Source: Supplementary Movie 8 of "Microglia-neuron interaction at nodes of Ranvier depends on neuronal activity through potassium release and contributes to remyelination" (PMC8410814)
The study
The authors film microglia near nodes of Ranvier, the short unmyelinated gaps along myelinated axons, in mouse tissue, and test what neuronal activity and potassium fluxes do to microglial contact with them.

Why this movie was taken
It belongs to the drug-treated set. A cultured, myelinated cerebellar slice from a CX3CR1-GFP/+ mouse was treated with tetraethylammonium (TEA, 30 mM), a broad potassium channel blocker. Green is GFP in microglia. Red is β1Nav-mCherry, delivered by lentivirus under a neuronal promoter; it clusters at nodes and is faint along Purkinje cell axons. The field was chosen because a microglial process tip touched a node at the start. The arrowhead marks that initial contact position; dashed lines trace axons. Single panel, spinning-disk confocal, 10 µm z-stacks every 30 s for 10 min (21 frames), realigned using the nodes as a fixed reference. Scale bar probably 5 µm, as in the companion slice movies, but not confirmed for this file.

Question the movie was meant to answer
How does a microglial process tip that starts at a node behave over 10 min when potassium channels are blocked?

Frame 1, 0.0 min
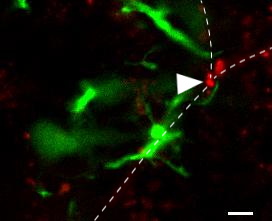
Microglia survey nervous tissue by extending and retracting fine, actin-driven processes, and here one of them has reached a node of Ranvier. At the node, clustered sodium channels regenerate the action potential, and potassium then leaves the axon through channels in and around the node, so an active node is a local source of potassium. Microglia also carry potassium channels; in other work, THIK-1 sets their resting potential and supports branching and surveillance [PMC5783715]. THIK-1 belongs to the two-pore family, and several of its members resist external TEA [PMC6121469], so TEA probably acts mainly on voltage-gated channels and may spare THIK-1. Other microglial channels could still be blocked, so this movie alone cannot say whether any change in contact begins in the axon or the microglia.

At the start, β1Nav-mCherry is concentrated in two neighbouring clusters where the traced axons meet, possibly nodal membrane at a branch point. A thin, hooked GFP-positive process curves against the cluster at the arrowhead and is probably the contacting tip, while a thicker process from another direction tapers to a fine end beside the upper cluster. The bright, branched body along the axon sends an arm toward the node, but its continuity with the hook is unclear, perhaps because the link is faint. The microglia remain branched, with slender processes. Whether the contact is stable cannot be judged from one time point.

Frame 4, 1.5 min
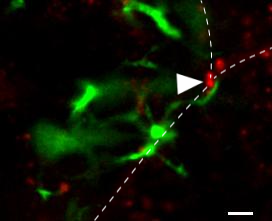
The microglia are still remodelling quickly in TEA, but the contact at the node holds: the hooked tip stays against the β1Nav-mCherry cluster while nearby processes move. The hook becomes thicker and brighter, its total GFP roughly tripling by 1.5 min, and its tip creeps about 1-2 µm along the cluster (if the bar is 5 µm). Because GFP fills the cytoplasm, this suggests that cytoplasm is flowing into the contacting process, although a shift in depth could add to it. The arm from the bright branched body thins over the same period, and a faint bridge now joins it to the hook. This makes it likely that both belong to one cell, whose arm is feeding its tip, and weakens the doubt raised earlier.

The thick process from the other direction dims along its outer 7 µm or so between 0.5 and 1.0 min, but its fine end stays faintly visible in place beside the upper cluster. The shaft has therefore probably thinned or bent out of the imaged depth rather than pulled back from the node. The branched body also shortens one process away from the node and extends another. TEA has not frozen the actin machinery, but 1.5 min is too short to call the contact stable.

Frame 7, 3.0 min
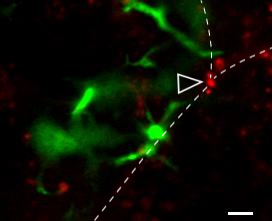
The microglial process lets go of the node. Between 1.5 and 2.0 min the hooked tip leaves the β1Nav-mCherry cluster while its arm thickens nearer the body, and by 2.5 min the arm is a short stub with a swollen end. GFP-filled cytoplasm is probably drawn back as the tip loses adhesion and its actin is dismantled, so the earlier thickening of the hook did not mark a stabilising contact. A faint point leads from the stub at 3.0 min, without regaining the node. A small β1Nav spot beside the arrowhead cluster was already faintly visible under the hook; it keeps brightening after the hook has gone while the upper cluster dims, which suggests a slow depth shift rather than uncovered membrane.

The other process reappears along its old course over about 9 µm by 2.5 min (if the bar is 5 µm), ending beside the upper cluster without clear contact. That is faster than microglial processes usually grow, which supports its having thinned or moved out of the imaged depth. One detachment fits weakened anchoring in TEA, but ordinary turnover could also explain it.

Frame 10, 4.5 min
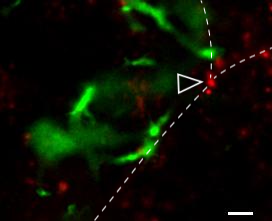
The process that left the node keeps withdrawing, and the microglia leave the arrowhead site uncovered. The stub's tip backs off along the axon by about 3 µm over 1.5 min (if the bar is 5 µm), an ordinary pace for microglial process retraction. The bright body behind it changes little until 3.5 min, then shrinks within a minute to less than half its area and narrows into two beads, and its fine side branches shorten or disappear. A cell soma would not deflate this fast, so the body is more likely a cytoplasm-filled swelling on a process, now probably draining back toward the cell, though a depth shift could contribute.

The other process appears to do the opposite: its end swells and brightens beside the upper β1Nav-mCherry cluster by 4.0–4.5 min while its shaft dims. Cytoplasm may be moving into the tip, but the upper cluster is also fading and the hazy cell region is brightening, so a slow change of depth could dim the shaft as well. The swollen edge abuts that cluster, but overlap through a 10 µm stack cannot prove contact, and the earlier hook also thickened before letting go. The two processes do not retract together, so TEA has not caused uniform withdrawal.

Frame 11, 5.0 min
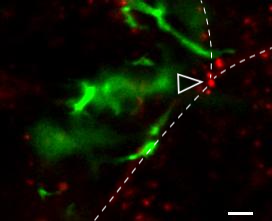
The microglia still leave the arrowhead site uncovered, but little else in this half minute can be read as cell movement. The upper β1Nav cluster and distant spots sharpen, the lower hazy cell region dims and another brightens, all in one step far larger than any earlier one, so the imaged depth has almost certainly jumped. The node and haze return close to their appearance at the start, which makes a useful comparison. The bright body on the retracted process does not recover its earlier size, so its loss of cytoplasm was real and not just a loss of focus.

The process beside the upper cluster, by contrast, again has a continuous, bright shaft and a fine tip, much as at 0.0 min. The shaft thinning and tip filling seen at 4.5 min were therefore at least partly a depth effect. The fine tip lies about 2 µm past the cluster (if the bar is 5 µm), which looks more like passing exploration than anchoring, though its apparent step forward since 4.5 min cannot be timed. A faint thread from the retracted process points toward the node, several micrometres short, and may have existed earlier out of view. New side branches on a distant thick process are likewise uncertain.

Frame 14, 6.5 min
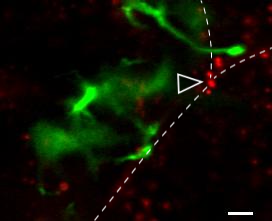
The microglial process near the upper β1Nav-mCherry cluster grows past the node rather than settling on it. Its tip advances by about 3 µm (if the bar is 5 µm) at an ordinary surveillance pace. The GFP-filled thickening moves outward along it, becoming a bright terminal bulb by 6.0-6.5 min as the shaft behind thins. Cytoplasm is probably flowing into the advancing tip; the nearby node clusters stay similarly sharp, so a depth shift is a less likely explanation than at 5.0 min. The bulb now lies beyond the cluster, which supports passing exploration.

The process that left the node makes a short, failed attempt to return. Its faint forward thread lengthens at 5.5 min, to roughly 7 µm from the arrowhead cluster, then draws back at 6.0 min as the bead at its base brightens, and is lost by 6.5 min, when the bead shrinks too. The thread's cytoplasm may be returning to the bead and then toward the cell. A faint strand now runs from this bead toward the hazy cell region, so the bead may belong to another branch, making my single-process drainage account less certain. The arrowhead site remains uncovered, yet microglia in TEA can still extend.

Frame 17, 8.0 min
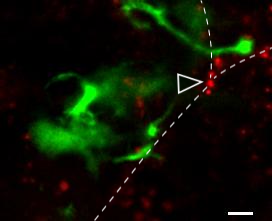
The microglia send a fine process back toward the node in a second attempt after the one that failed by 6.5 min. The bead at the retracted process's outer end refills and brightens, and from 7.0 to 8.0 min a faint thread lengthens from it toward the arrowhead by about 4 µm (if the bar is 5 µm), a brisk surveillance pace. Its visible end is still about 8 µm short, and the site remains uncovered. The bead may be a cytoplasmic reserve feeding the thread. TEA therefore does not prevent renewed probing after detachment.

The process that passed the upper β1Nav-mCherry cluster turns slightly away, and its bulb enlarges while forward growth stalls by 7.5-8.0 min. The tip has probably paused, perhaps against an obstacle or a faint β1Nav spot at its edge, though contact is unproven.

Farther away, a thin process curves around a dark, round space, which suggests surveillance of an unlabelled neighbour. Fine loops sharpen beneath the bright swelling as the whole cell region brightens, so a slow depth shift may reveal them rather than growth. A small twig also appears across the axon.

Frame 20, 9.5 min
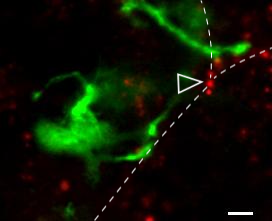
The microglia renew their probing around the node by shifting cytoplasm within processes. The thread aimed at the arrowhead site thickens and brightens by 9.0-9.5 min while its bead narrows and stretches into it, which supports the bead as a reserve. Its visible end advances by roughly 2-3 µm after 8.0 min, mostly by 9.0 min, and then stalls about 5-6 µm short (if the bar is 5 µm), where it blends into broader GFP haze. The original contact is not restored.

The process that passed the node now loses GFP from its terminal bulb, which shrinks and elongates, while its shaft thickens and swells beside the upper β1Nav-mCherry cluster. GFP overlaps that cluster from 9.0 min, so a side protrusion may be touching it, although the stack cannot prove contact. I called this process passing exploration, but its shaft may still engage the node.

Faint strands link the bead and the process along the axon to the hazy cell region, further weakening my single-arm drainage account. Elsewhere, the curved process extends a small-bulbed tip, while the twig across the axon disappears by 8.5-9.0 min.

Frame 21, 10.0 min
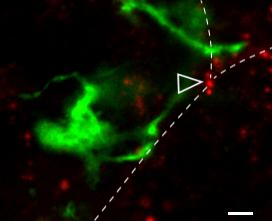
The microglia end the recording still remodelling, but no process has regained the arrowhead site. The thread aimed at it dims slightly near its bead and becomes broader and brighter toward its outer end, as if cytoplasm were still moving forward, yet its visible end remains about 5 µm short (if the bar is 5 µm). The process beside the upper β1Nav-mCherry cluster draws its shrinking terminal bulb back by about 1 µm while its shaft stays thick. GFP overlap with that cluster falls by about a quarter but stays well above its level at 8.0 min, so the possible side contact is neither confirmed nor clearly ended.

Away from the node, the curved process converts its bulb into a thin, beaded extension reaching roughly 2.5 µm farther within 30 s. That speed suits a filopodium-like probe fed by stored cytoplasm. The broad cell region continues a steady brightening that began after 5.0 min, while the upper cluster fades, so a depth shift is the likelier cause than cytoplasmic redistribution.

In TEA, then, this contact was lost within 2 min of filming and was not restored despite continued motility. That fits impaired anchoring or a lost nodal cue, but one contact cannot exclude ordinary turnover or locate TEA's action.

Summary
Microglia survey tissue with actin-driven processes. At nodes of Ranvier, clustered sodium channels regenerate the action potential and axonal potassium efflux may signal to microglia, which have potassium channels of their own. TEA could act on either cell, although microglial THIK-1 is a two-pore channel and several of that family resist external TEA [PMC6121469].

A fine microglial tip held a β1Nav-mCherry cluster from 0 to 1.5 min, filling with GFP as its arm thinned, then detached between 1.5 and 2.0 min and shortened to a stub. The branched swelling behind it shrank mainly after 3.5 min. The imaged depth drifted and then jumped back at 5.0 min, but the swelling did not recover, so its loss of cytoplasm was largely real. A thread lengthened toward the node at 5.5 min and was lost by 6.5 min; a second grew from 7.0 min and stalled about 5 µm short (if the bar is 5 µm). Another process grew past the upper cluster, formed a terminal bulb by 6.0-6.5 min and pulled back slightly by 10.0 min, with uncertain side contact from about 9.0 min. Motility therefore persisted in TEA while the original contact was lost.

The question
In TEA, the contacting tip leaves the node within 2 min and does not return to the arrowhead site by 10 min. The authors' arrowheads mark contact in the first 4 of 21 frames and in none afterwards. Two incomplete re-approaches and the extending second process argue against general paralysis.

Whether TEA caused the loss is answered only partly. In the paper's companion movie of an untreated myelinated slice, a node contact is also lost by 2.0 min, but it is regained repeatedly and marked in 10 of 21 frames; in a remyelinating slice it holds in all 21. Letting go is therefore ordinary, and what sets the TEA movie apart is the failure to re-contact. These are single examples. A review of work on these nodes reports about 40% fewer microglia-node contacts with TEA [PMC12823472], which agrees but does not separate axonal from microglial action. Projection also leaves true membrane contact unproven.

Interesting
1. Swellings fill and empty as processes move: the hook fills as its arm thins (0-1.5 min), the second process's bulb travels outward and then shrinks, and the bead narrows as its thread thickens (8.0-9.5 min). Microglia may store cytoplasm for rapid growth. Moderately sure, because depth affects brightness; test with faster volumetric imaging, a membrane marker and an actin reporter.

2. The detached process probes toward the node twice but stalls. A directional cue may survive TEA while adhesion fails, or the regrowth may follow the axon or chance. Low confidence; test by comparing regrowth angles across many nodes with and without TEA, and after washout.

3. The TEA node contact follows the same time course as an untreated internode contact in a companion movie: marked through 1.5 min, then never again. TEA may remove what makes a node worth revisiting. Low confidence, with one example of each; test by scoring re-contact rates at many nodes and internodes, with and without TEA and with THIK-1 blocked.

